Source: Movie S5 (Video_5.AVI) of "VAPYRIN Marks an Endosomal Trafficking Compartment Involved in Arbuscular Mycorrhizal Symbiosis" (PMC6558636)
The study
VAPYRIN is a plant protein needed for arbuscular mycorrhiza, the symbiosis in which fungi grow inside root cells. Earlier work found it on small mobile structures of unknown identity, called Vapyrin-bodies. The authors co-express tagged VAPYRIN with markers for different subcellular compartments and compare their positions over time by confocal microscopy.

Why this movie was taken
It is the test against a Golgi marker. Nicotiana benthamiana leaves were infiltrated with Agrobacterium for transient expression of VAPYRIN-GFP (green) and mCherry-MEMB12 (red), a SNARE protein that localizes to Golgi stacks. Yellow is where green and red overlap in the image. The channels were acquired sequentially to avoid bleed-through. Single merged panel, 50 frames; the printed clock runs from 00:00 to 04:12 (min:s), about 5.16 s per frame. A white circle marks a small group of compartments. The white bar is probably 10 µm, as in the matching still figure; its length is not stated for the movie.

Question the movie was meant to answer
How are the VAPYRIN-GFP structures positioned relative to the Golgi marker, and how does this behave over time?

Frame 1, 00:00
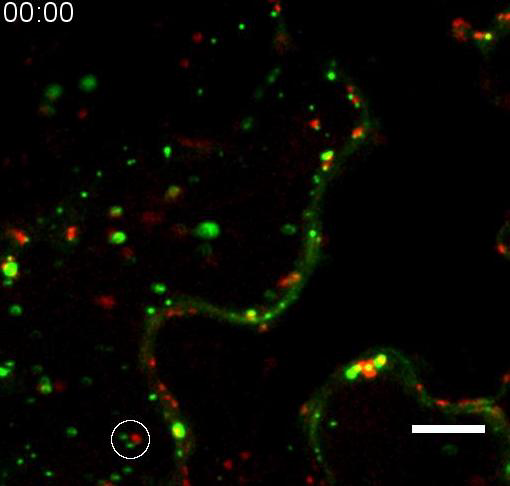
These are leaf pavement cells, in which a large vacuole presses the cytoplasm into a thin layer against the lobed wall. Plant Golgi are dispersed as many separate stacks, typically carried along actin by myosin XI motors, and mCherry-MEMB12 marks them here. VAPYRIN combines an MSP domain with ankyrin repeats (PMC9445082), both protein-binding modules, so it probably joins membranes through partners. Its normal setting is a root cell hosting a fungus; here it is expressed transiently in leaf without one, so body number and size may be exaggerated.

VAPYRIN-GFP is concentrated in discrete bodies, from submicron dots to a few 2–3 µm across if the bar is 10 µm, with a weaker diffuse pool in the cytoplasm along the cell edges. Golgi stacks form a largely distinct population. Many VAPYRIN-bodies abut a stack or partly overlap it, as in the cluster at one cell lobe, while others, especially small dots, have no stack nearby. In the circled group, two small bodies sit against one side of a stack without merging.

Crowding in thin cytoplasm could create such contacts, and sequential acquisition can offset moving organelles. The test is whether neighbours travel together, which would suggest tethering, or drift apart.

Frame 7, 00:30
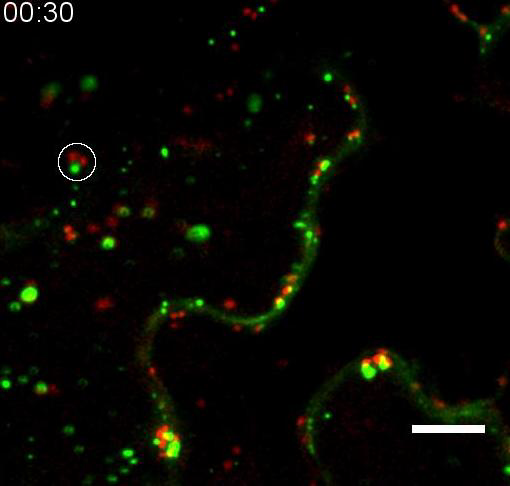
VAPYRIN-bodies and Golgi stacks are travelling together. The originally circled group drifts about 3.5 µm (same scale assumption) over 20 s to the large VAPYRIN-body at the cell edge. A second mixed group approaches faster, at roughly 0.4 µm/s on average and with an uneven pace, as is common for myosin-driven Golgi. By 00:25 both have apparently been absorbed into a crowded cluster where the large body had mostly stood alone. Spacing within each group changes as it moves, so the contacts look flexible rather than fixed.

Shared travel makes chance overlap less likely, but streaming could carry neighbours along the same actin track without a tether. Stationary pairs and the compacting lobe cluster also keep their company, whereas one isolated stack remains without a bright body, so association is common but not obligatory. VAPYRIN signal stays largely beside MEMB12, arguing against simple residence in these Golgi membranes. The group circled at 00:30 is a different one, with a body against stacks.

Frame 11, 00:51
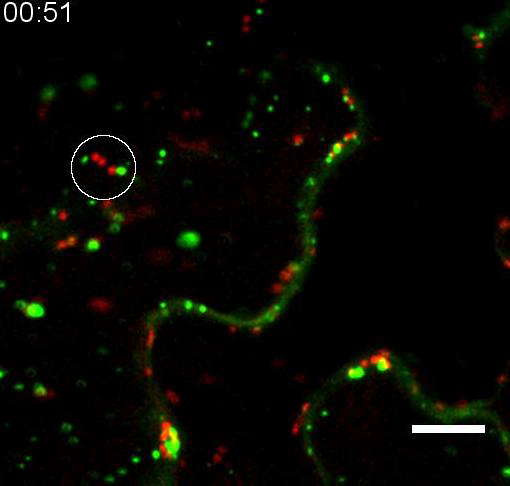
The circled Golgi stacks and VAPYRIN-bodies stay in company while their arrangement is remodelled. At 00:30 a larger body lies against a compact knot of stacks; a smaller body is visible by 00:36. By 00:51 the group has opened into a chain about 5 µm long, with a VAPYRIN-body at each end and stacks between, after moving roughly 4 µm. The larger body appears to change sides between 00:41 and 00:46, although exchange with another body cannot be excluded at 5 s sampling. Lining up along a shared actin track could produce this stretching; persistent company through it favours loose attachment, without proving a tether.

Below this group, several stacks shift without a bright body each, so Golgi movement probably does not require one. Two faint, ring-like VAPYRIN structures nearby come together yet stay distinct, suggesting contact without fusion; their hollow look may be real or partly defocus.

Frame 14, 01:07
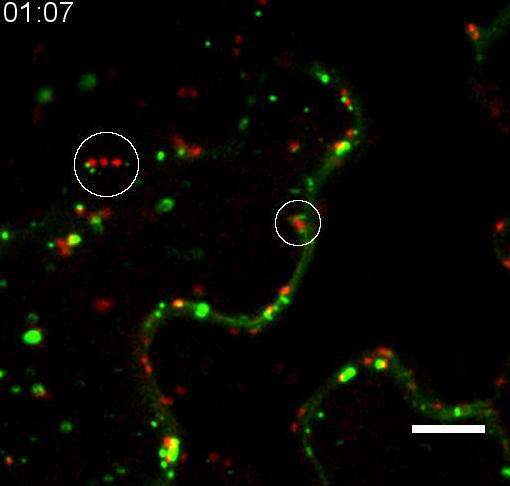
The circled group gives up its larger VAPYRIN-body while the Golgi stacks stay, so these contacts can be broken. The body still touches the end stack at 00:56, lies roughly 5 µm from it by 01:01, and has left the group by 01:07. The three stacks barely move and line up evenly, keeping only small bodies at their ends. The departing body was probably picked up by its own actin-based transport or by streaming that bypassed the stacks. My earlier reading of their persistent company as loose attachment therefore holds only for tens of seconds.

Elsewhere partnerships form or loosen. In the group below, a body and stacks about 3 µm apart close into contact. A large body, apparently the same one throughout, crosses to the cell edge at about 1 µm/s. A stack beside it at 00:56 seems to trail by 3 µm, although sequential acquisition may distort spacing at that speed. Together this favours dynamic, reversible association over fixed tethering.

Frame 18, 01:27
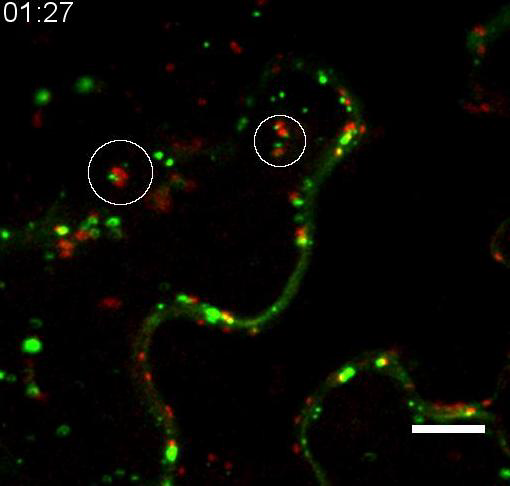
The Golgi chain folds back into a compact knot, yet its small VAPYRIN-bodies stay with it, so my "tens of seconds" limit fits the departed large body but not these. The stacks are still in line at 01:12; the chain bends by 01:17 with a small body between stacks, and all are bunched by 01:27. Stretching is therefore reversible, perhaps as stacks leave and rejoin a shared actin track.

A second, newly circled group gives stronger evidence for joint travel. Stacks and small bodies run about 10 µm (assumed scale) along the cell edge at roughly 0.6–0.7 µm/s, reach a nearly stationary stack by 01:22, then slow and form a mixed chain with bodies beside and between stacks. That speed suits myosin-driven transport.

Between the two groups, the reverse occurs: stacks disperse and blur, probably leaving the focal plane, while two bright bodies remain without them. Association thus survives rearrangement and fast travel but remains breakable from either side, with VAPYRIN mostly beside MEMB12 throughout.

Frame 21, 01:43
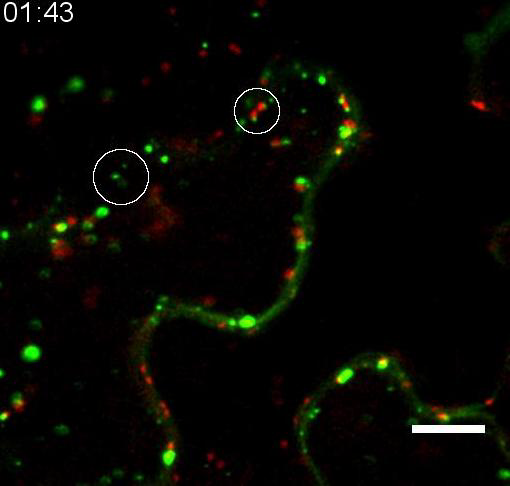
The Golgi stacks now abandon the small VAPYRIN-bodies in the first circled group. The knot starts to slide away by 01:32 and sits roughly 2.5 µm (assumed scale) from the brighter body by 01:38. By 01:43 it is gone, while two small bodies remain nearly in place. The stacks probably moved on along actin, out of focus or into the blurred Golgi patch nearby. This corrects my previous note: small bodies can part from stacks too. Being left behind argues against a permanent link and suggests that something else, perhaps another membrane or cytoskeletal contact, holds these bodies.

The second group splits differently. Two stacks travel about 4 µm with small bodies still at their margins, averaging 0.25 µm/s and slower than their earlier run. The third stack stays behind with its own body, which swings from one side of it to another without losing contact. A shared streaming direction explains such pivoting less easily than local adhesion does, so transient tethering remains plausible.

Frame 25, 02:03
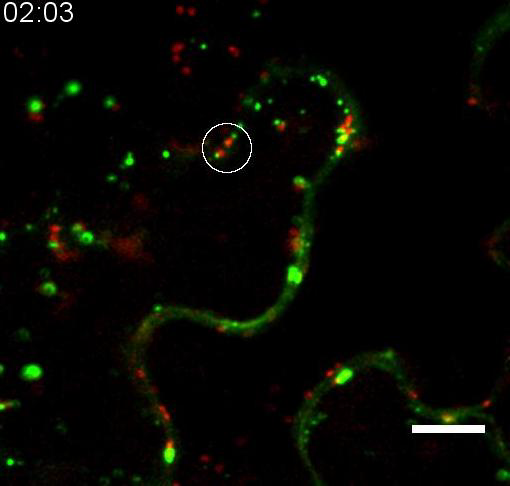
The circled Golgi pair and its small VAPYRIN-bodies make another joint run, then pause together. They cover about 6 µm (assumed scale) in 10 s, at 0.5–0.65 µm/s, and nearly stop by 01:53. By 01:58 they have lined up with a body at each end. This stop-and-go motion suits myosin-driven transport, and company kept through both run and pause favours transient adhesion over chance passing. The stack left behind also still has a body, apparently now on its opposite side.

Elsewhere VAPYRIN-bodies move alone. A large one runs about 8 µm along the cell edge between 01:43 and 01:48, about 1.5 µm/s, with no obvious stack partner, then creeps another 1 µm and halts. In the cluster inside the cell, a body overlapping stacks at 01:53 is gone by 01:58, perhaps the one then seen just beyond. The abandoned small bodies stay put without Golgi.

Two bright bodies in and near this cluster now show rims. The one just beyond the stacks looked filled at 01:58 and appears as an open crescent by 02:03, as it dims. VAPYRIN may coat a compartment's surface, but a body sliding out of focus could look the same.

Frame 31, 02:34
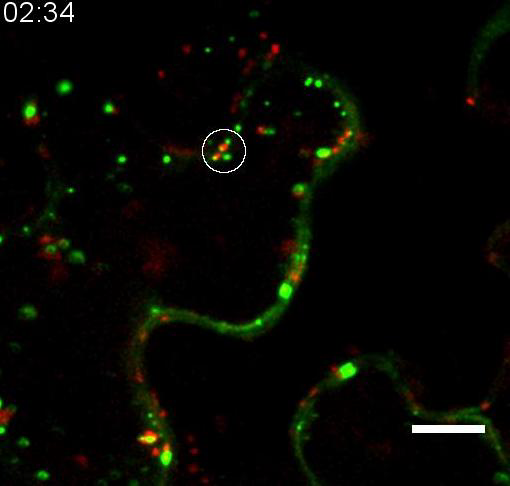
The paused Golgi pair gains a VAPYRIN-body, so these associations also form around resting stacks. The pair hardly moves for 30 s. A small body lies just beyond the chain at 02:19, and by 02:24, probably after a hop of about 3 µm (assumed scale), one sits against the pair's flank and stays to 02:34. Capture at a stationary stack is hard to explain by shared streaming and favours transient adhesion. The neighbouring stack also keeps a body, which swings from below it to its side.

A mixed group shows the fastest joint run so far. Bodies and stacks move toward the cell edge at roughly 0.8–1.6 µm/s, fastest between 02:24 and 02:29. By 02:34 they have slowed to about 0.8 µm/s beside another body–stack pair. The group strings out and regroups on the way, as expected for flexible links on actin. Its strong overlap on reaching the edge may be partly close packing or sequential acquisition.

Independence is less certain for a large body that leaves the field: it starts without a clear stack, but weak MEMB12 signal appears along one margin as it goes. Several stacks rearrange around one nearly stationary small body.

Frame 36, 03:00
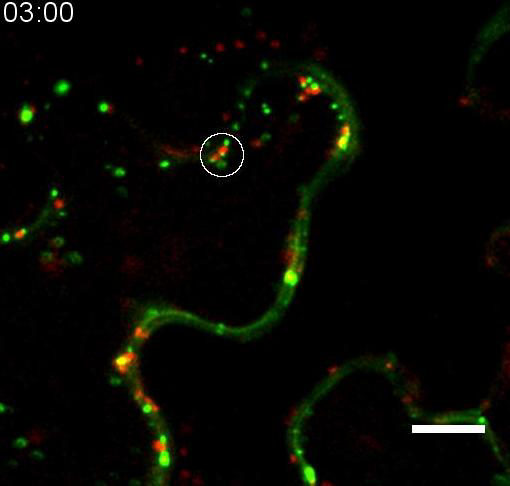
A resting pair of VAPYRIN-bodies acquires Golgi neighbours, the converse of the earlier capture. Two bodies at the top of the lobe have no adjacent stack at 02:34; by 02:45 three or so stacks have gathered among them, and the mixed cluster persists to 03:00. The cluster then holds four or five bodies, so some stacks probably arrived with VAPYRIN-bodies of their own. Retention on arrival favours transient adhesion, although a shared stopping site on actin is possible.

The mixed group at the cell edge keeps running and leaves the neighbouring body–stack pair behind. It covers about 8 µm in 10 s (assumed scale), stops by 02:50, then creeps. Its strong overlap survives the slow phase, so sequential acquisition alone cannot explain it; close packing or overlap in depth probably contributes.

Across the neighbouring wall, a large body parts from its adjacent stack, speeds up from about 0.9 to 1.5 µm/s, then stops. During the run it has a MEMB12 spot at one end, probably another stack carried along or met on the way, and some overlap remains when it stops. This body therefore changes Golgi company rather than travelling clearly alone. The circled pair and its bodies hardly shift, extending their association to roughly a minute.

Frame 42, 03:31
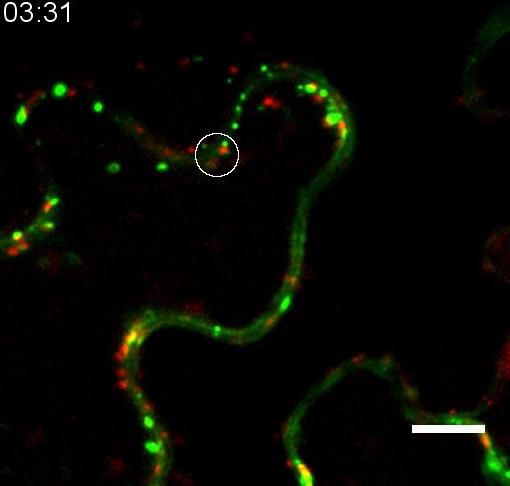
Golgi stacks leave or bypass VAPYRIN-bodies in two places, so contact does not reliably hold them. At the top of the lobe, most of the recently gathered stacks slide about 4 µm (assumed scale) inward by 03:10, leaving several small bodies behind. They stop near another small body; my earlier reading of retention there looks too strong, and a brief shared stopping site explains it as well. Along the cell edge, a stack overlapping the large body at 03:10 lies about 3 µm beyond it by 03:16, probably having passed it on actin.

The strongly overlapping group at the cell bend instead stays joined while reversing: it advances about 4 µm by 03:16, elongates, then retreats about 3 µm by 03:31, while most nearby stacks shift much less. The circled pair barely moves for about 100 s from its 01:53 pause, but the body it gained at 02:24 does not stay. That body dims, a body is seen at another flank at 03:05, and none is there by 03:10, so it left or sank out of focus after roughly 40 s. One stack dims too, probably by defocus. Contact lifetimes thus range from seconds to over a minute, favouring intermittent, weak attachment.

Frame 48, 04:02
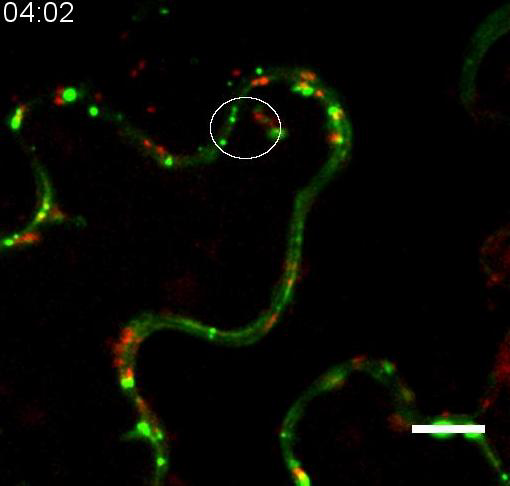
The Golgi stack in the circled group gives up its VAPYRIN-body partners, ending the longest association followed here. It resumes slow movement by 03:41, overlapping a small body, and by 03:52 sits between two of them. It then veers into the lobe, covering about 5 µm (assumed scale) in 10 s, and approaches a large VAPYRIN-body, while the small bodies stay lined up along the cell edge. Myosin-driven pulling probably overcame a weak link, though the stack may simply have switched actin tracks.

The large body had come the other way. It probably left the crowded edge of the lobe by 03:36, slowed, and crept toward the stack, dimming as it went. Fainter MEMB12 signal already surrounds it before the stack arrives. At 04:02 the bright stack still lies about 4 µm from the body's centre, with this fainter signal bridging the gap, so the body's nearest Golgi partner is probably not the incoming stack.

The strongly overlapping group at the cell bend has also dispersed by 03:41, leaving mainly Golgi stacks; close overlap therefore does not make the association permanent.

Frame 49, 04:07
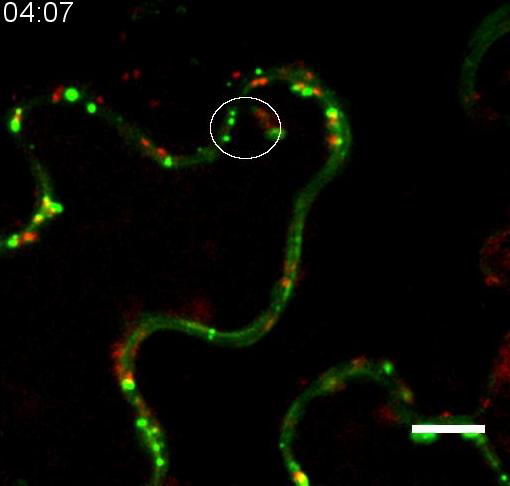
The Golgi stack and large VAPYRIN-body in the circled lobe remain neighbours, both nearly at rest and about 3–4 µm apart (assumed scale) at their centres, with fainter MEMB12 signal between them. The stack has clearly exchanged its old surroundings for new ones, but direct contact with the large body is not shown, and both may simply have stopped near the same place. The small bodies the stack abandoned remain along the cell edge and draw slightly closer together, so something other than this stack keeps them there.

At the cell bend, several stacks dim or shift, probably leaving the focal plane, while one VAPYRIN-body stays capped by its stack: neighbours in the same cytoplasm behave differently, which streaming alone explains poorly. At the wall junction of the lobed cell, a bright body now sits against stacks. A faint VAPYRIN structure lay about 3.5 µm away at 04:02; it may have travelled in, or another body may have come into focus.

Intermittent, exchangeable contact remains the best reading.

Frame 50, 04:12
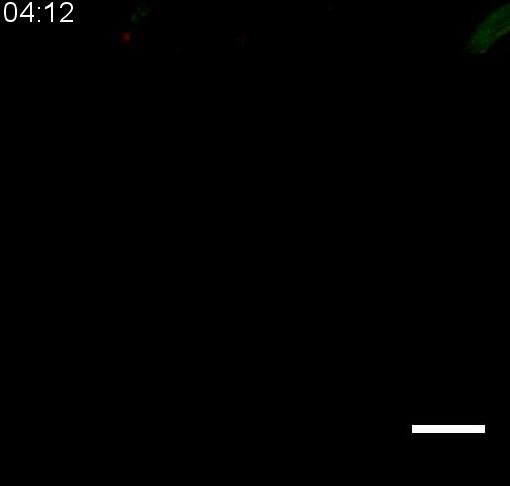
The cells have not lost their VAPYRIN-bodies or Golgi: recording stopped partway through this last scan, so only the uppermost strip was acquired. The cytoplasm at one edge is cut off along a straight scan line, whereas above that line its diffuse VAPYRIN-GFP persists, and a lone MEMB12 spot and a faint VAPYRIN patch remain near their earlier places. The circled stack and large body fall outside the strip, so whether they went on to touch stays unknown.

The movie therefore ends on the 04:07 evidence. VAPYRIN-bodies form a population largely distinct from the Golgi, often beside stacks and sometimes moving or resting with them for a minute or more, yet partners separate and are exchanged. That fits transient adhesion, with shared actin tracks and streaming probably contributing. Neither a tether nor the bodies' membrane identity is shown, and transient expression without a fungus limits what this says about mycorrhizal roots.

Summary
In these leaf epidermal cells, VAPYRIN-GFP forms bodies largely distinct from MEMB12-marked Golgi stacks, and the two meet, travel together and part within thin, streaming cytoplasm. At 00:00 many bodies abut stacks and others stand alone. One circled group stretches into a chain by 00:51, loses its large body by 01:07 and refolds by 01:27; its stacks then abandon two small bodies by 01:43. A second group runs along the cell edge around 01:22 and again before 01:53, then rests with its bodies for about 100 s. It gains a body by 02:24 and has lost it by 03:10. Its remaining stack leaves the small bodies and by 04:02 nears a large one, without shown contact. A mixed group runs at up to 1.6 µm/s (assumed scale) around 02:29. Stop-and-go motion suits myosin-driven transport on actin, and these speeds are near those reported for Golgi in tobacco leaf (averages 0.7–1 µm/s, PMC8514473), but the motor is not tested here. Transient adhesion probably adds to shared tracks and streaming. The scan stops partway at 04:12.

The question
VAPYRIN-bodies lie mostly beside Golgi stacks rather than in them, and the association is frequent, dynamic and reversible. Separate signals at 00:00 and 01:07 show distinct populations; in mycorrhizal Medicago roots, VAPYRIN puncta likewise did not co-localize with a Golgi marker (PMC9445082). Depending on the detection threshold, about 26–39% of VAPYRIN spots have a MEMB12 peak within 1.2 µm, against 10–15% when matched to MEMB12 positions about two minutes away in the same movie. Association therefore exceeds that simple chance estimate, although drifting cytoplasm weakens the control. Shared runs and rests (01:22–03:00) show neighbours staying together for a minute or more. Departures (01:01–01:07, 01:32–01:43, 03:10) and the stack's exit (03:41–04:02) show that contacts break. Strong overlap occurs at 02:34–03:31 but disperses by 03:41. The movie answers position and behaviour clearly at this resolution, but mechanism only partly: it cannot separate tethering from shared tracks, nor identify the bodies' membrane.

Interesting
Some VAPYRIN-bodies look hollow or crescent-shaped (00:51, 02:03, 02:34). VAPYRIN may coat a vesicle or endosome-like compartment, or the surface of a protein condensate. Confidence is low, because bodies turn from filled to ring-like as they dim, which defocus could produce, and saturation would hide a dim centre in the brightest. Super-resolution imaging, a membrane dye and correlative electron microscopy would test this.

Small bodies stay nearly still after their stacks leave (01:43, 03:10, 04:02–04:07). Another partner, such as ER, plasma membrane or cytoskeleton, may hold them. The behaviour recurs, but anchoring is a guess, since small bodies might simply lack a motor. Co-imaging those partners, and optical-tweezer pulling on stacks, would test it.

A large body can run fast without an obvious stack (01:43–01:48, about 1.5 µm/s), so it may recruit its own myosin. A second fast one (02:45–02:50) carries or meets MEMB12 signal at one end, so solo transport rests mainly on one clear run, in which a defocused stack could be missed. Latrunculin B, dominant-negative myosin XI tails and fast volumetric imaging would test this, ideally at native expression in mycorrhizal roots.

